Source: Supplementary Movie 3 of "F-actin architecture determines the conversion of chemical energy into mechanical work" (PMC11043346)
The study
The authors enclose purified actin and skeletal muscle myosin II in lipid-covered water-in-oil droplets, with no cells, to film the actin network and measure ATP use at the same time. ATP use is read with an enzyme-coupled assay: each ADP turned back into ATP oxidises one NADH, which then no longer fluoresces.

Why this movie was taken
It is a control for the assay, using s-nitro-blebbistatin, an inhibitor of myosin ATPase activity. Left column, labelled "Regular actin": presumably without the drug. Right column: with 1 mM s-nitro-blebbistatin. Top row: actin (red) and myosin (green; yellow where both overlap). Bottom row: NADH fluorescence (white) of the droplet above. Actin is 6 µM and myosin 50 nM. Spinning-disk confocal was used for the proteins. The printed clock runs from 0 to 20 min over 21 frames, about 1 min apart. Scale bars 10 µm.

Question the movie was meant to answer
Do the arrangement of actin and myosin and the NADH signal change over time, and do they differ between droplets with and without the inhibitor?

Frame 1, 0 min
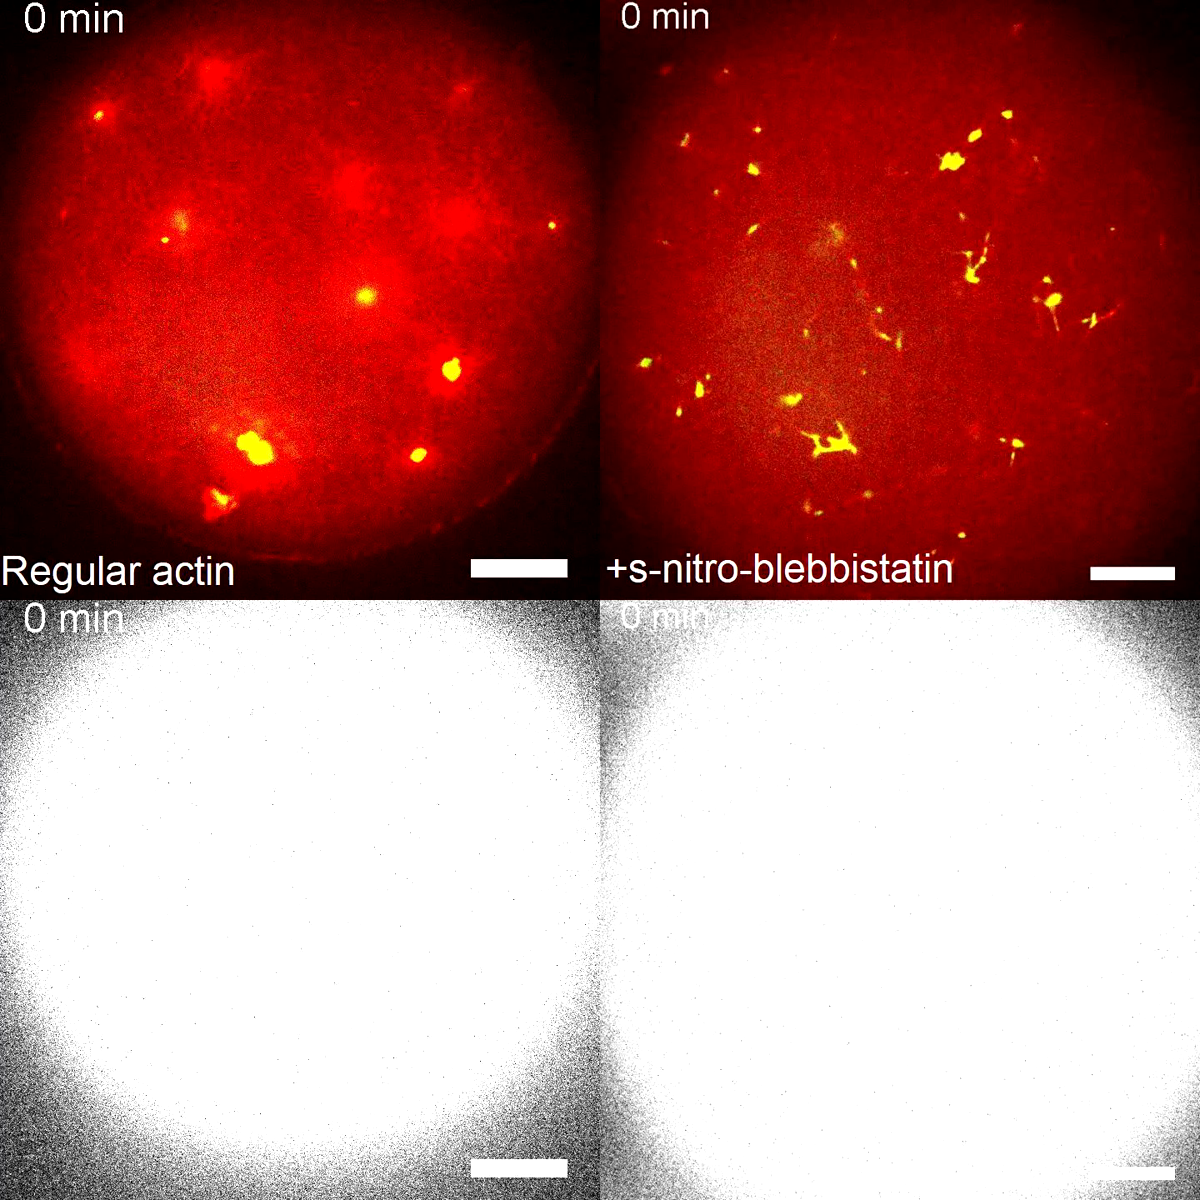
Each droplet is a cell-free contractile system: actin filaments form the network, and skeletal myosin II, which typically assembles into bipolar filaments, binds and pulls on them. Each myosin head spends one ATP per cycle, and actin assembly also hydrolyses ATP. The coupled enzymes (probably pyruvate kinase and lactate dehydrogenase) rebuild ATP from ADP at the cost of one NADH, so falling NADH fluorescence should report total ATP turnover. Blebbistatin is known to stall heads before the power stroke with phosphate still bound, weakly attached to actin (PMC6050972). Nitro forms are less fluorescent and more photostable, useful when NADH is excited at short wavelengths, but related compounds dissolve poorly (PMC4886532), so much of a 1 mM dose may not be free. The test is whether blocking the motor stops both actin rearrangement and NADH loss.

The two networks already differ. Without drug, myosin sits in a few compact, rounded foci, several surrounded by actin-rich haloes, as expected if motors had gathered actin inward before filming began. With the drug, myosin forms many small, irregular, sometimes branched clusters in a nearly even actin background with little halo, suggesting aggregation or binding without effective contraction, though one frame cannot show movement. NADH is plentiful in both droplets, but their interiors saturate the display, so starting levels cannot be compared and only the dimmer edges could reveal an early loss.

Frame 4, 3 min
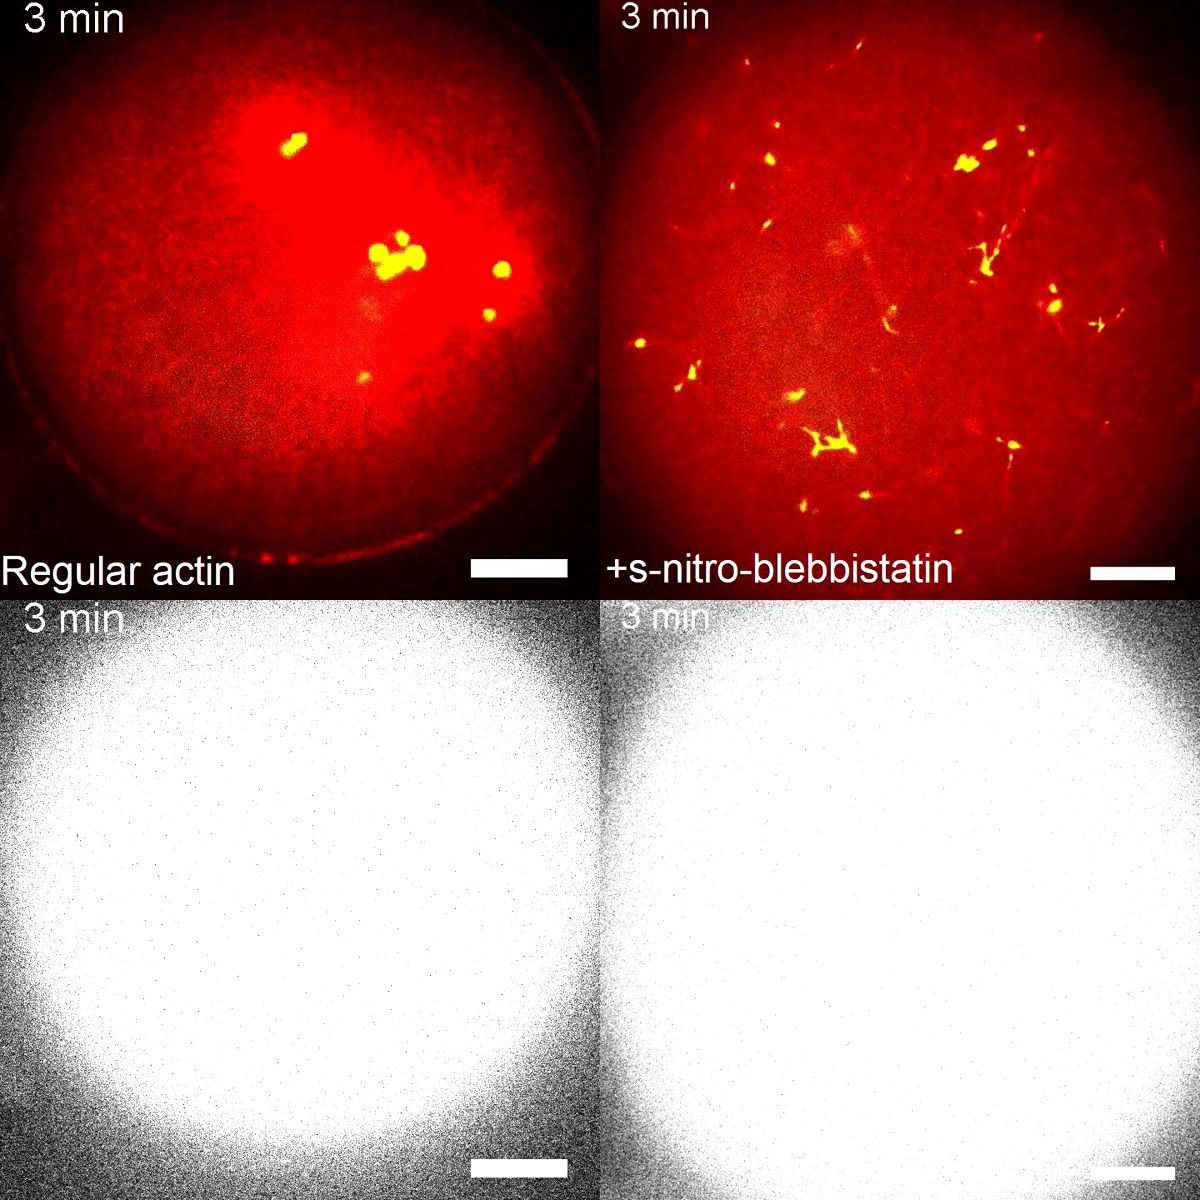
Without the drug, myosin is contracting the network, drawing separate actin-myosin foci into one cluster. The scattered haloes begin to connect within the first minute, form a continuous actin-dense mass by 2 min, and by 3 min several myosin foci touch inside it while actin near the periphery loses over a third of its brightness. Motors probably pull on filaments shared by neighbouring foci, so haloes merge first and then carry their cores together. Individual foci cannot be followed reliably at one-minute spacing, and some may have left the focal plane. A thin actin layer remains at the lipid border, so some filaments may stay attached there.

With s-nitro-blebbistatin, the branched clusters keep their shapes and spacing, shifting together by about 2 µm, with a rotation of about 3 degrees, like slow turning of the whole network. This movement supports the earlier inference that the drug leaves clusters without effective contraction.

NADH still saturates the display inside both droplets, but the unsaturated edges have already dimmed by about a quarter to a third in each. ATP use, bleaching or both are therefore under way from the start, and the two droplets cannot yet be told apart.

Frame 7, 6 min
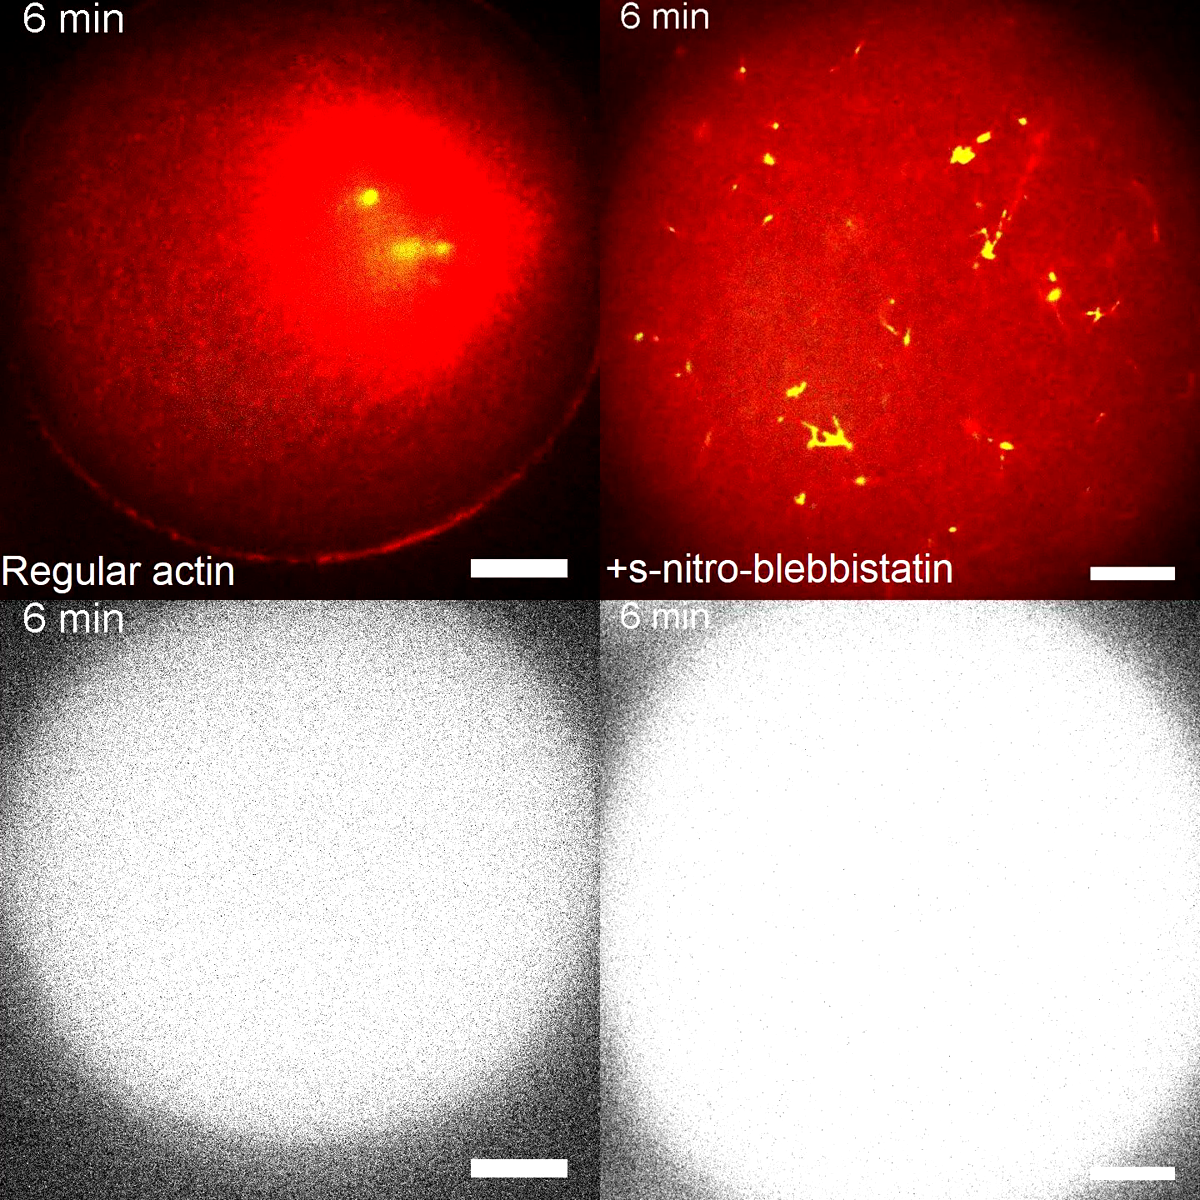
Without the drug, myosin keeps pulling the network together, turning the irregular actin mass into one rounder aggregate. The upper myosin focus moves from roughly 16 to 7 µm from the main cluster, and the outlying foci on the other side also close in, so contraction converges from several directions. The central myosin blurs abruptly between 4 and 5 min, probably by moving out of the focal plane rather than dispersing, since its neighbours are still converging.

NADH in this droplet's interior now falls visibly below display saturation, progressively from 4 min. The loss is even rather than centred on myosin, as expected if small metabolites diffuse across the droplet within seconds. Its edge signal is down to less than half of the starting value.

With s-nitro-blebbistatin, the main clusters keep their shapes and spacing, while those near one edge fade, fitting a slight focus shift or tilt of the network. The NADH interior stays saturated, but the edge keeps dimming, to roughly 60-75% of its start. The droplets have therefore begun to separate: the faster loss without drug suggests that motor activity drives much of the ATP use, though bleaching and drug fluorescence could contribute.

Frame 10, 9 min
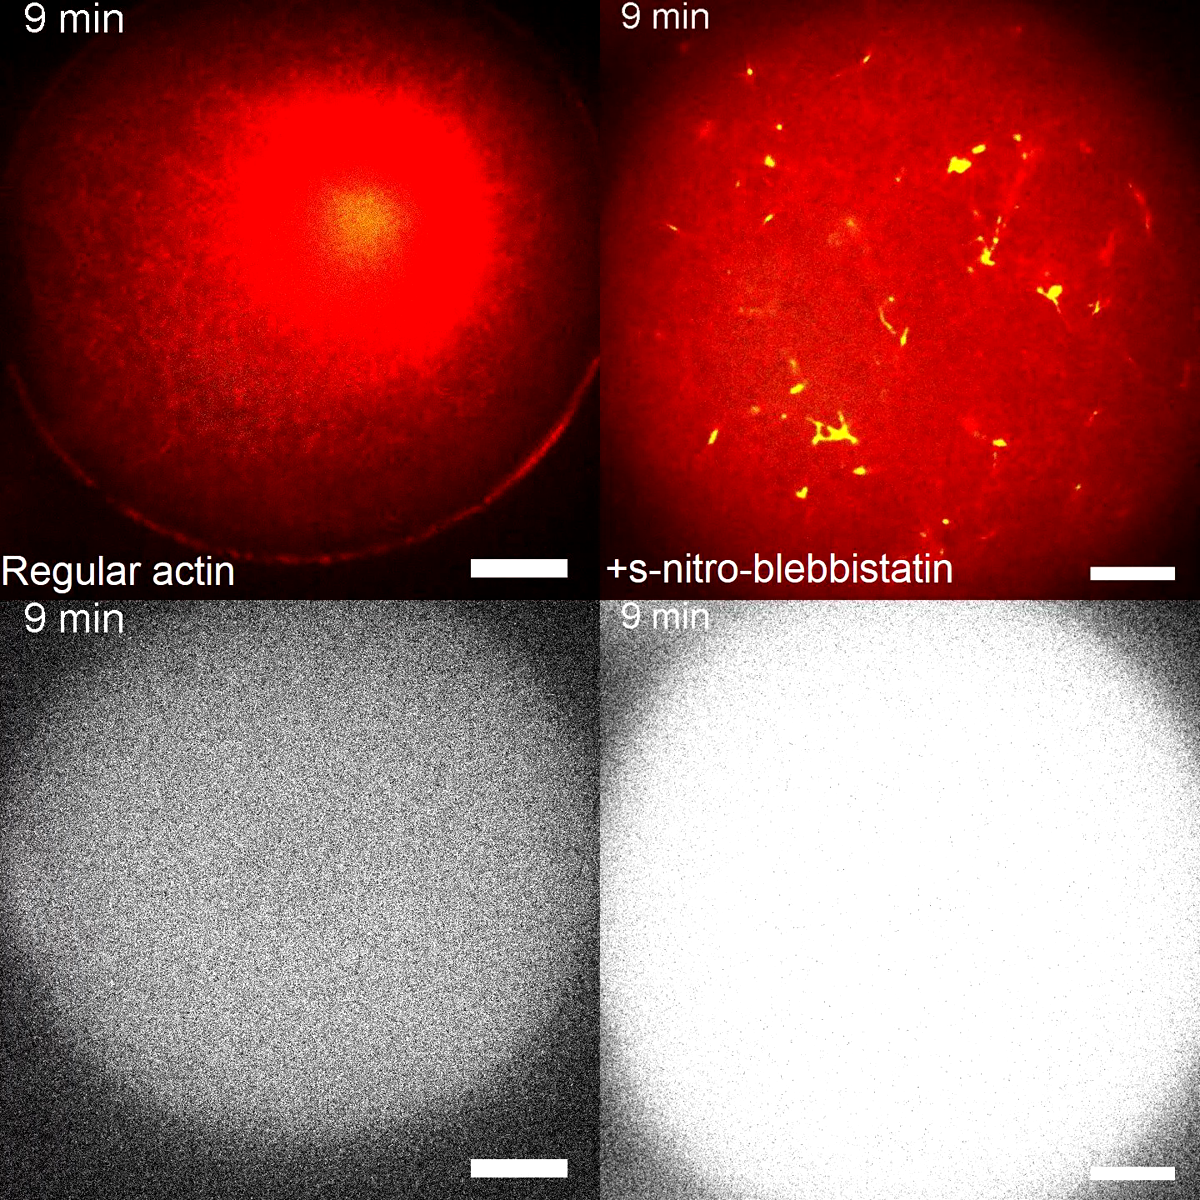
Without the drug, myosin is completing the large-scale contraction. The last separate foci reach the centre of the aggregate by 7-8 min, and the actin mass rounds up and shifts about 3 µm, roughly toward the middle of the droplet. By 9 min myosin is only a soft glow about 7 µm wide, centred in the actin, most likely a single cluster above or below the focal plane, although partial dispersal cannot be excluded.

ATP turnover continues as visible rearrangement slows: NADH keeps falling minute by minute, evenly across the droplet, from near saturation to mid-range. Myosin heads probably keep cycling against a compacted network, with actin turnover perhaps adding to the cost, so ATP use need not track visible movement. Photobleaching could contribute.

With s-nitro-blebbistatin, the clusters keep their arrangement but, for the first time, draw slightly closer together: distances between them shrink by about 4% from 6 to 9 min. Residual motor activity could cause this weak contraction, though a network tilting or moving through the focal plane could mimic it. NADH stays saturated inside while its edge dims further. The widening contrast strengthens the case for motor-driven ATP use.

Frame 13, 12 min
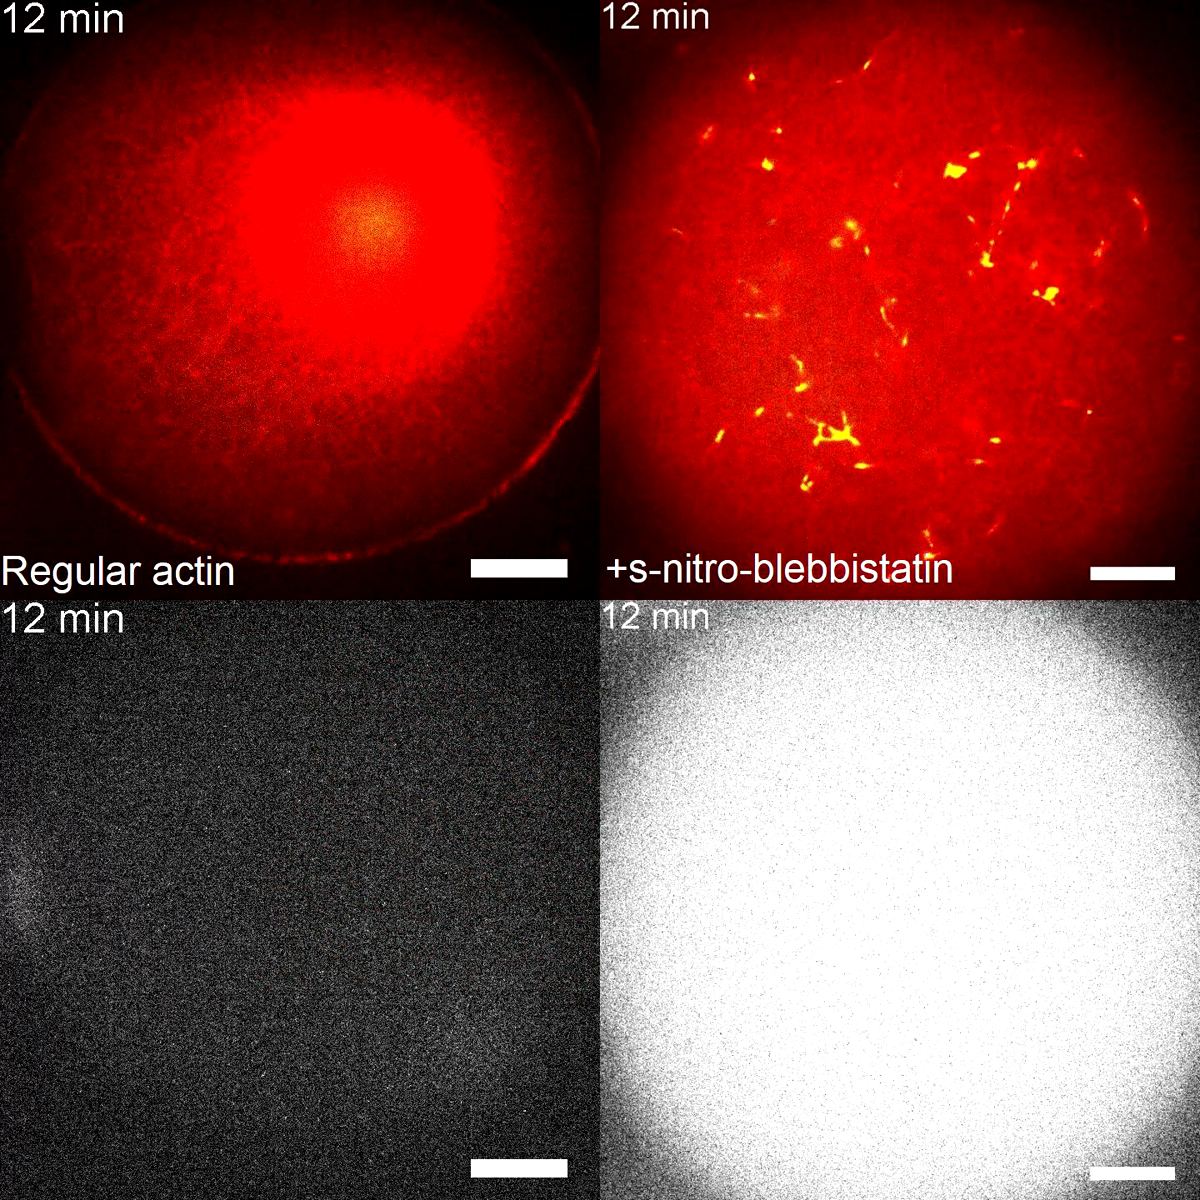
Without the drug, ATP turnover has consumed essentially all the detectable NADH, while the contracted network hardly changes. NADH falls by nearly equal steps each minute to 11 min, without an obvious slow tail, and by 12 min the droplet barely stands out from background. ATP use therefore does not visibly slow once the network has stopped contracting. The assay is near its limit: a flat signal from here would mean NADH is exhausted, not that myosin has stopped. If pyruvate kinase is the regenerating enzyme, it could keep remaking ATP without NADH while its phosphoenolpyruvate lasts. The actin mass stays roughly 28 µm across and the myosin glow stays at its core, so contraction has probably reached a force balance.

With s-nitro-blebbistatin, the clusters draw a further 2-3% closer while keeping their arrangement; strands and small clusters that sharpen probably come into focus. NADH is still saturated centrally, but the loss seen at its edge since the start now spreads inward, so the unsaturated rim widens. Residual myosin activity, actin assembly or bleaching could each explain it.

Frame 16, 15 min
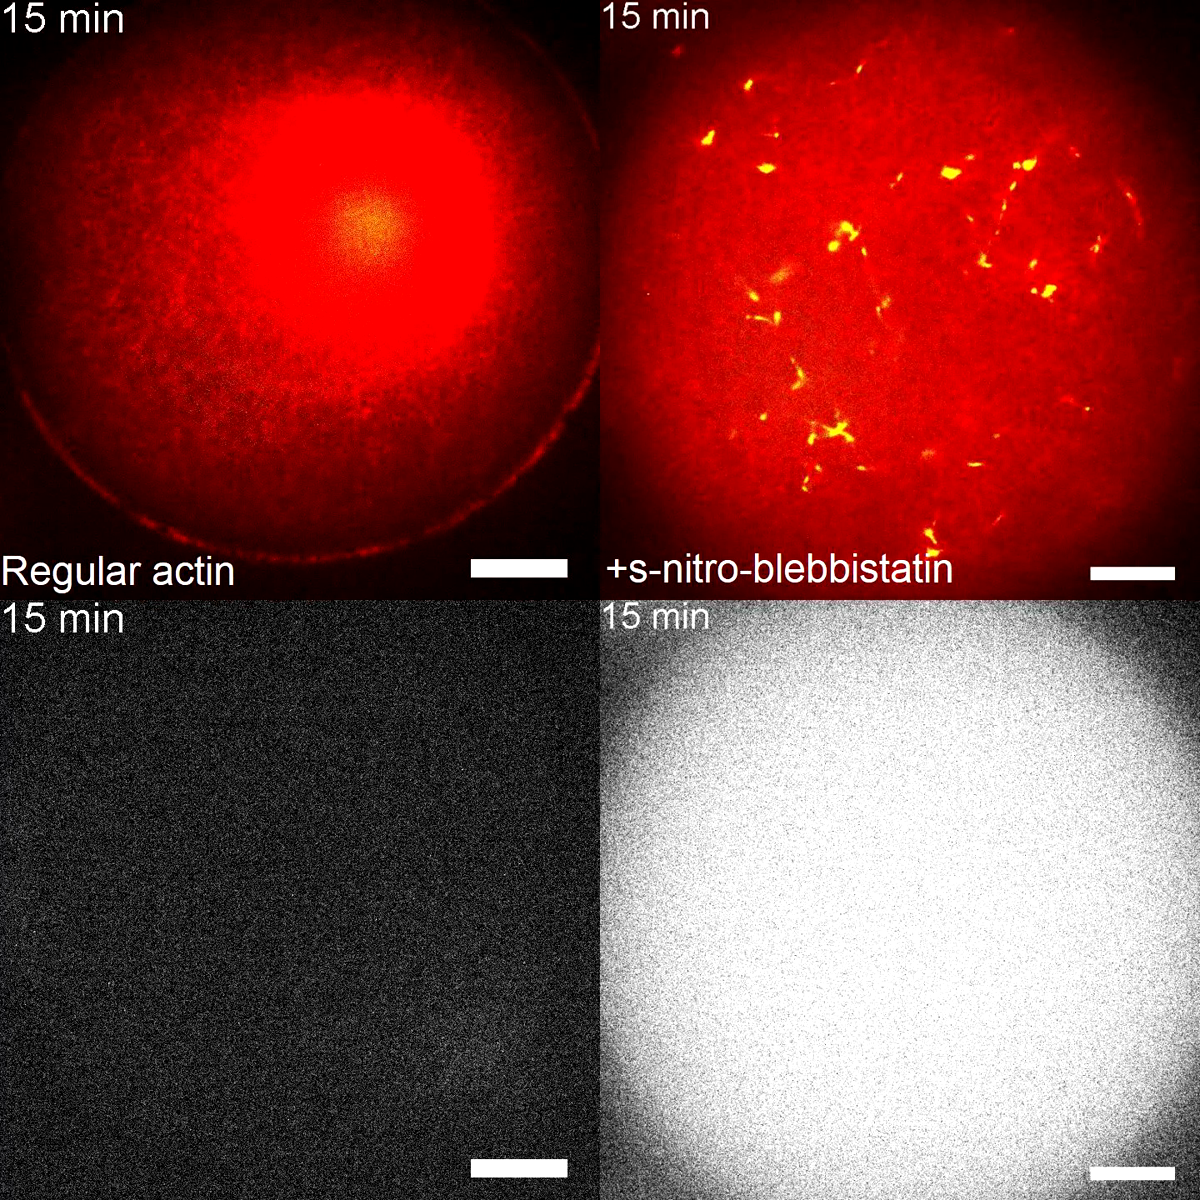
ATP use, or another slow drain on NADH, now reaches the middle of the s-nitro-blebbistatin droplet. The saturated centre turns grainy by 15 min, mostly in one step between 13 and 14 min, with almost no change in the next minute; such unevenness suggests small illumination changes on top of a steady loss. The rim leads, probably because less droplet volume lies in the light path there. The main branched myosin cluster shrinks to about half its area in focus, while other clusters sharpen elsewhere, so the network is probably tilting or passing through the focal plane. Clusters otherwise move by less than 1 µm, so the drain does not accompany strong contraction. Incompletely inhibited heads, actin turnover or bleaching remain possible sources. If illumination and starting NADH are similar, this late fall also argues against bleaching as the main cause of the loss without drug, although drug fluorescence may contribute.

Without drug, NADH reaches its floor by 13 min, so the assay can no longer report ATP turnover. The compact actin mass and its myosin glow persist with no clear relaxation, whether held by active motors or by crosslinks.

